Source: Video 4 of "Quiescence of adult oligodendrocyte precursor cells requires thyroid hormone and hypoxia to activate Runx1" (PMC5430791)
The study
The authors purify oligodendrocyte precursor cells (OPCs) from the optic nerves of 7-day-old rats, culture them at different oxygen levels with or without thyroid hormone, and study how this affects their division and development.

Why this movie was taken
It follows hormone-treated, low-oxygen cultures after a change of medium. About 300 OPCs were plated on a coated glass-bottom dish and kept for 14 days in 1.5% oxygen with the growth factor PDGF and thyroid hormone. The medium was then replaced with one containing 10% fetal bovine serum, and recording began (time 0), in 1.5% oxygen. Single panel, label-free differential interference contrast, grey scale; no fluorescent markers. The legend gives one image every 20 min for 120 h. The printed clock starts at 00:00 and ends at 005:01:00, which fits days:hours:minutes (121 h) at that interval. No scale bar is visible in the first and last frames.

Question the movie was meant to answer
What, if anything, happens to the shape and behaviour of these cells over about five days after the switch to serum-containing medium?

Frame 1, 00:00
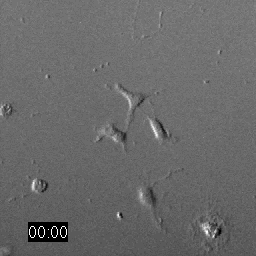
Oligodendrocyte precursors (OPCs) are the dividing, migratory cells that supply the myelin-forming oligodendrocytes of the optic nerve. In earlier culture work, PDGF keeps them dividing, while thyroid hormone helps time their exit from the cell cycle and their differentiation. High serum instead can push them toward an astrocyte-like fate, the "type-2 astrocyte", which in mouse cultures is star-shaped with many processes around a large, flat body (PMC5658394). Their choice therefore depends on the signals around them. These cells have had 14 days of hormone, PDGF and 1.5% oxygen. Replacing that medium with 10% serum asks whether they can still respond, and how: by spreading, branching, dividing, differentiating or dying.

At the moment of the switch, most of the cells are sparse and simply shaped, with small bodies and only a few processes. One is three-armed and reaches toward a broader neighbour, one is spindle-shaped beside them, and another extends two long, thin processes from opposite sides. This fits precursors that have not built the branched arbor of a mature oligodendrocyte, although shape alone cannot prove identity without markers. The population is mixed: a few cells are round, and one granular body sits within a halo of fine radiating material, probably a differentiated oligodendrocyte or a degenerating cell. No cell is broadly flattened yet, so this is the baseline for any serum response.

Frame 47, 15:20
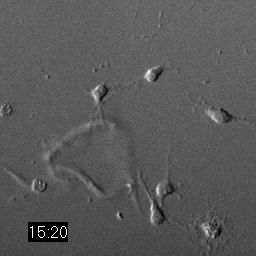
Over the first 15 hours in serum, the precursors are highly motile and reshape repeatedly, but they have not clearly flattened. By 02:39 the three-armed cell and its neighbour have shortened into compact bodies, and from 03:39 they touch through ruffling processes. Between 05:20 and 06:20 they appear to slide past each other and exchange places: the neighbour pushes a long leading process across the other cell and its body follows it out, while the three-armed cell moves back the opposite way. A thin process later spans the gap between them. The lowest cell shuttles along its own long processes, reaching the haloed granular body by 06:40, returning by 08:40, going out past it again by 11:20 and coming back by 14:40. The spindle cell travels into that cell's territory and becomes bipolar by about 10:20, and another cell enters by 12:39.

Bodies following processes already in place suggest actin- and microtubule-driven exploration followed by pulling of the body. In other cultures, OPCs also alternate rest with bouts of movement (PMC3648797), so 14 days of hormone and low oxygen have not immobilised these cells. None of these frames shows a division.

The round cell and haloed body have barely changed, so they are probably inert or dying. The large, blurred, ridged sheet at 15:20 is ambiguous: it could be an arriving flat cell or out-of-focus material, so I would not yet count it as serum-induced flattening.

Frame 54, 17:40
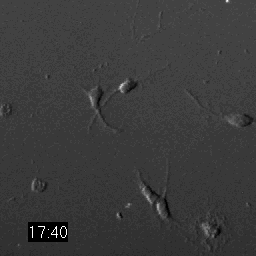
The precursors are migrating by pulling their cell bodies along processes they have already laid down. The lower two show this best: from about 16:00 the cell that was ahead slides back along its neighbour while the other moves up its own slender process. They lie side by side by 16:40 and have swapped places by 17:40, still touching. The process tips shift much less than the bodies, suggesting that adhesions hold the arms while actomyosin and microtubules move the nucleus and cytoplasm, as in other migrating neural cells.

The right-hand cell moves off, trailing a long process. One of the upper pair travels along the strand toward its neighbour, which lengthens a curved arm. Contact therefore does not simply repel these cells.

The large ridged sheet vanished within 20 minutes, so it was almost certainly drifting material, not a flattening cell. After nearly 18 hours in serum, there is still no clear spreading, and I see no division.

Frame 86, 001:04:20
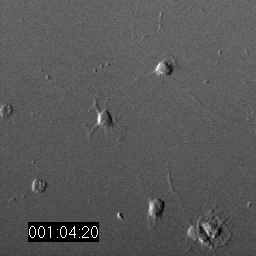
The precursors are shifting from travel to local reshaping, possibly the first sign of a serum response. The early moves are quick: by 19:20 the left cell of the upper pair has slid to the far end of its curved arm, and by 21:20 one of the lower pair has reached the haloed body, trailing a long process. Both then stay nearly in place for hours. The left cell replaces its bipolar form with several short, branching processes by 001:04:20, and the remaining lower cell shortens, with a stubby, veil-like extension. Their polarity is probably weakening as protrusion spreads around the cell edge, though a pause between migrations could look the same.

Not all have stopped: the upper right cell keeps moving outward, its connecting strand thinning, and the right-hand cell leaves view. The curved rim now around the haloed body may be the newcomer's lamella or the body's own membrane. I see neither division nor broad flattening.

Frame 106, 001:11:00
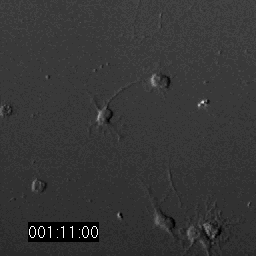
The precursors are still alternating between pausing and migrating, so the loss of polarity I suggested earlier now looks more like a pause than a lasting serum response. The lower cell stays compact until about 001:07:40, then tapers and moves toward the pair at the haloed body, a thin process trailing behind. That cell has rebuilt a front and rear, probably by focusing protrusion on one side and contracting the other.

The newcomer beside the haloed body puts out thick new arms by 10:00. The long process it trailed on arrival still runs back into its body, most clearly at 09:00 and 10:00, so it stays anchored far behind the cell that made it. In the last hour the smooth curved rim becomes uneven and broken, which favours a transient lamella of the newcomer.

Between the upper two, the strand does not break: by 05:20 the left cell has a distinct curved process toward its neighbour, which has stopped moving away and drifts slightly back. Contact or tension could explain this. That neighbour's body looks two-lobed at times, but no daughters separate, so I do not call it division. Broad flattening is still absent after 35 hours.

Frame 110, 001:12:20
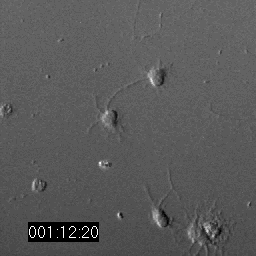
The precursors have paused again and are remodelling in place. The lower cell had tapered toward the pair at the haloed body, and its front thins into a long process by 11:20, but by 12:20 it has largely withdrawn that front. Its body is now a compact oval, shifted slightly back toward two thin rear processes. Probably the front lost adhesion while the rear arms stayed anchored, so contraction drew the cell body back.

One of those rear arms meets the newcomer's long trailing process, which is continuous with the newcomer at 12:00. The two cells are therefore in contact through thin arms, although nothing here shows whether that contact carries tension or a signal.

The upper right cell's two lobes merge into one smooth body with short, fine protrusions around its edge, which argues for a shape change rather than division. Its neighbour keeps the curved process and barely moves. The newcomer's thick arms give way to several thinner ones. At 36 hours, no cell has broadly flattened.

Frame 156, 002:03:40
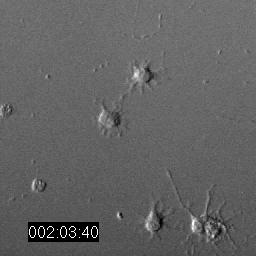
The precursors are giving up long, directed arms for many short ones all around the cell, now in three cells at about the same time. Through 001:20:00 the upper left cell still feeds cytoplasm into its link with its neighbour, which thickens as its body tapers into it. From about 22:40 it rounds up again and its body broadens modestly, with short processes around it by 002:03:40. The upper right cell becomes star-shaped and, in the last few hours, moves back toward its neighbour as the link shortens. The lower cell withdraws its rear arms, then sprouts a short fringe. Actin-driven protrusion is probably no longer focused at one front. A shared serum response is plausible, but similar pauses have reversed before.

The newcomer does the opposite: it stays beside the haloed body, fans long arms around it and raises a thick new one by about 002:01:40. Its old trailing process outlasts the lower cell's arm that met it, so contact between those two comes and goes while the process stays in place. At nearly 52 hours, I see no division or broad flattening.

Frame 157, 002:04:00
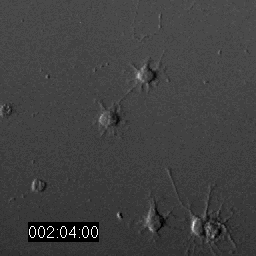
The precursors keep their star-like, many-armed form over these 20 minutes, with only fast, local remodelling of their processes. The upper right cell edges slightly away from its neighbour, pausing its recent approach. The link between them changes from a thick, uneven arm to a thin, straight thread, as expected if cytoplasm drains back into a cell body and the remaining strand is held under tension. Short processes around both upper cells have changed length and position, so their edges are still exploring rather than settling into a stable arbor. The lower cell draws out slightly toward its upper process, while the newcomer holds its long arms beside the haloed body.

The round cell keeps its place and outline, consistent with an inert or dying cell. The whole field dims, so fainter processes are not evidence of retraction. I see no division or broad flattening, and one interval cannot show whether the multipolar state will last.

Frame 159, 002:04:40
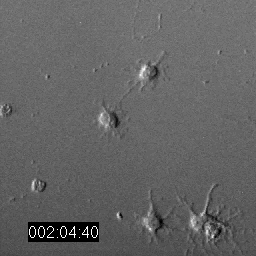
The precursors keep their many-armed form but renew individual arms within tens of minutes, so the multipolar state is dynamic rather than a stable arbor. The newcomer shows this best. Its longest arm has a swollen end at 04:00, the swelling lies about halfway down at 04:20, and by 04:40 the outer part of the arm is barely visible. Its upright arm meanwhile thickens and bends at the tip. Probably cytoplasm drains inward from one arm while another fills, so the cell rebalances its arms without moving its body. Whether the far tip also let go, or left a thread too thin to see, is not clear from these frames.

The lower cell draws its tapered upper end back toward the body, leaving a slender process, and keeps fine processes on the newcomer's side. The upper right cell loses some short upper arms, thickens the one pointing away from its neighbour, and edges that way. The link behind it stays straight for most of its length but fades or turns near the neighbour, so contact there may be loosening.

I see no division or broad flattening.

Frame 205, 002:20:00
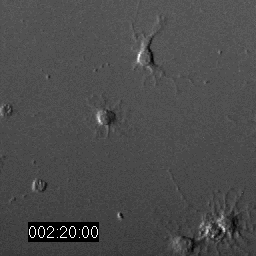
The precursors now diverge: one repolarises and migrates, another holds the many-armed state, so serum has not imposed a shared, lasting form. The upper right cell loses its link to its neighbour by 05:40 and becomes a star with a few stout arms by 12:20. It then commits to one arm, which thickens and reaches an old strand by 17:20; by 20:00 the body has moved up it, with a forked front and thin, branched processes behind. The fork's tips lie on remnants already there, so it may be following an old adhesive track. Its neighbour stays put with short radial processes throughout, now too long to dismiss as a brief pause.

The lower cell becomes a compact star, then travels until it nearly touches the haloed pair. The newcomer shifts around the haloed body and fans out fine arms. Its long arm shows at full length again by about 05:20, along the same line as before, and stays anchored while the body moves away from it. Its contents probably drained without the tip letting go. I see no division or clear flattening.

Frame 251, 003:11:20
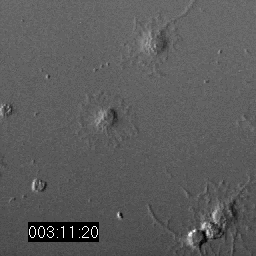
The two upper cells are now flattening, the clearest sign yet of a response to serum, though it is not steady. The left one leads: by 002:22:40 its smooth, domed body has become low and granular, and by 003:02:20 its relief is about half what it was at 002:20:20. From about 05:00 it domes up again in part, while its fringe of fine processes keeps widening, reaching about a fifth farther out by 003:11:20. The right one stops migrating and sends a long arm out of view by 03:40, yet its body does not follow. From about 06:20 it also loses its steep edges and spreads within a radial fringe. The divergence I described earlier was therefore partly one of timing.

Probably new adhesions all around the edge let actin pull the cytoplasm outward, thinning the body. This fits a serum-induced type-2 astrocyte, but an oligodendrocyte laying down membrane could look similar without markers. The inert round cell keeps its contrast throughout, so focus drift is unlikely to explain it.

As the right cell's arms spread over the old strand, the strand disappears by about 002:22:20, so the cell has probably picked it up or displaced it. The lower cell joins the haloed pair and extends a long arm away, but its body stays tall and rounded, so flattening is not universal. I see no division.

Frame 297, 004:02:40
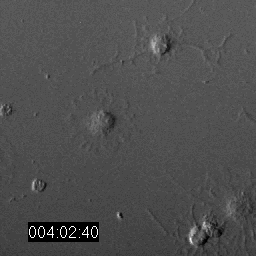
Flattening now reaches the cluster, while the two upper cells show that it can be lost and regained. The outermost cell beside the haloed body, the former newcomer, lowers into a broad granular mound by 003:21:40. It then slides away from the other two in the last few hours, leaving a gap, so this cell can spread and still move. Its fringe fans out as its body thins, probably through the same rim adhesion and outward actin pull. The lower cell stays tall beside the haloed body.

The upper left cell is still partly domed at 14:20, then lowers again by about 17:40 and stays low within a wide fringe. The upper right cell grows an arm that reaches a row of three old particles at about 16:00. It takes them one after another by 20:20: each leaves its fixed place and shifts inward along the arm, and the last stops partway. They had not moved since the switch, so the arm is probably gripping and hauling them on its surface or engulfing them. OPCs in mouse cortex do ingest axons (PMC9889886). A second arm, on the opposite side, forks by 22:00. Its body ends more steep-edged, probably as adhesion and cytoplasm shift into the arms.

Flattening with branching could suit either an astrocyte-like or an oligodendrocyte fate. I see no division.

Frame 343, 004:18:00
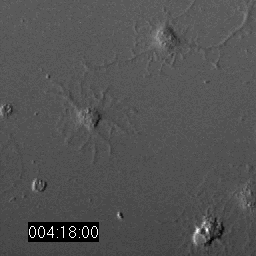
The upper left cell gives up its even, flattened form and builds a true star shape, so its last spread state held for hours rather than days. Its fine fringe gives way to fewer, stouter radial arms from about 05:20, with one thick arm by 09:20, and the fringe comes to reach roughly 40% farther out. From about 11:20 to 15:20 its body is compact and steep-edged, drawn into thick arm bases. By 18:00 the body has lowered again, but the long arms remain. Probably cytoskeleton and cytoplasm are first concentrated in selected arms, then the body relaxes.

One arm reaches the tip of its neighbour's arm by about 13:40, apparently restoring contact. That neighbour broadens and lowers again while its outer arm grows out of view, so flattening and long arms can coexist. This suits a process-bearing astrocyte-like cell, though without markers an oligodendrocyte remains possible. Near the inert round cell, a very thin curved margin also comes into view, probably the edge of another spread cell lying mostly outside the field.

The flat cell leaving the cluster moves farther away. The lower cell stays tall beside the haloed body; its long arm fades and breaks up between about 10:20 and 15:00, the outer stretch staying in place, and its body becomes ring-like, possibly vacuolated or degenerating. I see no division.

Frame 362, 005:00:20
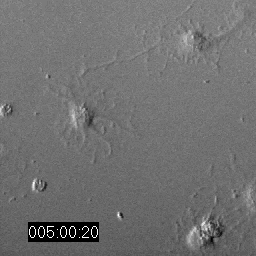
The two upper cells keep their wide fringes of processes but shift their bodies within them, so a spread, many-armed cell in serum can still migrate. The upper right cell barely moves until about 22:20, then slides along its thick outer arm by roughly one body width in two hours. Several fine processes and the link to its neighbour stay where they were, now stretching behind it. Probably these remain adherent while the cytoskeleton carries nucleus and cytoplasm forward, the same mode used on the first day.

That link reaches the left cell's arms most clearly by 20:00 to 21:20, supporting the restored contact. By the end its last stretch is faint, so contact may be loosening as the cells draw apart. The left cell also shifts slightly away and lowers again.

The lower clustered cell loses its ring-like look and becomes a broad, smooth dome, which weakens my suggestion of degeneration. After five days the cells have changed shape, but no single stable form has emerged, and I see no division.

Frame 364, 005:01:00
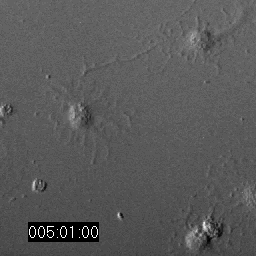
The upper cells end the movie still remodelling. The right one creeps another fraction of a body width along its outer arm, while its link toward the left cell stays largely in place, as if adhesions hold the process while the body is pulled forward. The link's far end now has a small side branch, so it is still an active process, but its continuation to the left cell is too faint to confirm contact. The left cell's body becomes a more compact oval, and fine processes in its fringe are replaced within 20 minutes. The lower clustered cell stays a broad dome.

Over five days in serum, small, simply shaped, migratory cells have become broader cells with wide, many-armed fringes, without losing motility. This fits a gradual shift toward an astrocyte-like state, and suggests that long hormone and low-oxygen exposure left them responsive. Without markers, however, fate is unproven. I saw no division, so the change came from remodelling existing cells. The round cell stayed inert throughout.

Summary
OPCs read external signals and set their shape through adhesion and the cytoskeleton. In these cells, that machinery still worked after 14 days of hormone and low oxygen. On the first day in serum, small cells with few arms crawled by extending thin processes and sliding their bodies along them; one pair apparently exchanged places by 06:20 and another by 17:40. They then alternated between migration and pauses, with directed arms giving way to many short ones in three cells by about 002:03:40. This was reversible: the upper right cell repolarised and travelled by 002:20:00.

Flattening came later. The upper left cell lowered from 002:22:40, the upper right from about 003:06:20, and the outermost clustered cell by 003:21:40. Probably adhesions around the rim let actin pull cytoplasm outward. Even then, bodies rose and lowered again over hours, arms stretched and retracted, and cells migrated until the end at 005:01:00. The one live cell left beside the inert haloed body stayed tall longest and became a broad dome late. I saw no division.

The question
The movie answers this partly. The shape change is clear: small cells with two or three arms (00:00, 001:11:00) become multipolar (002:04:00), then lower, granular cells within wide fringes of processes (004:02:40, 005:01:00). The relief of the two upper bodies roughly halves between the first and last days. Their behaviour changes less, because they keep migrating and remodelling. The change is slow, unsynchronised and partly reversible.

The study's companion movies help to separate serum effects from ordinary behaviour. A hormone-treated, low-oxygen cell filmed for 24 hours, with no serum in its description, also switches between long arms and a ragged fringe, so the many-armed form alone is not a serum response. Its body stays compact and steep. Two cells filmed for four days after PDGF removal also stay tall, then become round or granular without a wide fringe. Lowering of the body is therefore the better candidate for a serum effect, though these are few cells of different culture age, filmed separately.

The authors' legend calls the cells in the present movie type-2 astrocytes, and mouse OPCs in 20% serum become flat, star-shaped and mostly GFAP-positive within three days (PMC5658394). The shapes here fit that, which would mean long-treated precursors remain plastic. The movie itself has no markers, so it cannot prove fate.

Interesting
1. Cell bodies slide along processes that stay anchored (17:40, 005:00:20), even after spreading. Migration and flattening may therefore be compatible programmes. I am fairly sure of the movement, but not its motor. Imaging labelled nuclei, actin and paxillin while inhibiting myosin II would test it.

2. Arms seem to clear what they touch. An old strand disappears under the upper right cell's arms by 002:22:20, and between 003:16:00 and 003:20:20 one arm takes three long-fixed particles in turn and shifts them inward. I am fairly sure that the particles move, but not whether they are engulfed or dragged on the surface, nor whether they guided the arm. Coating the dish with pH-sensitive beads would distinguish uptake from surface transport.

3. Solitary cells flattened before the cells beside the haloed body; one of those flattened and moved away, and the other only broadened late. Contact with neighbours or dead material may delay the serum response, or these cells may simply differ in identity or health. My confidence is low with so few cells. Plating isolated cells and pairs on micropatterns, then staining for GFAP, MBP and viability, would separate these explanations.

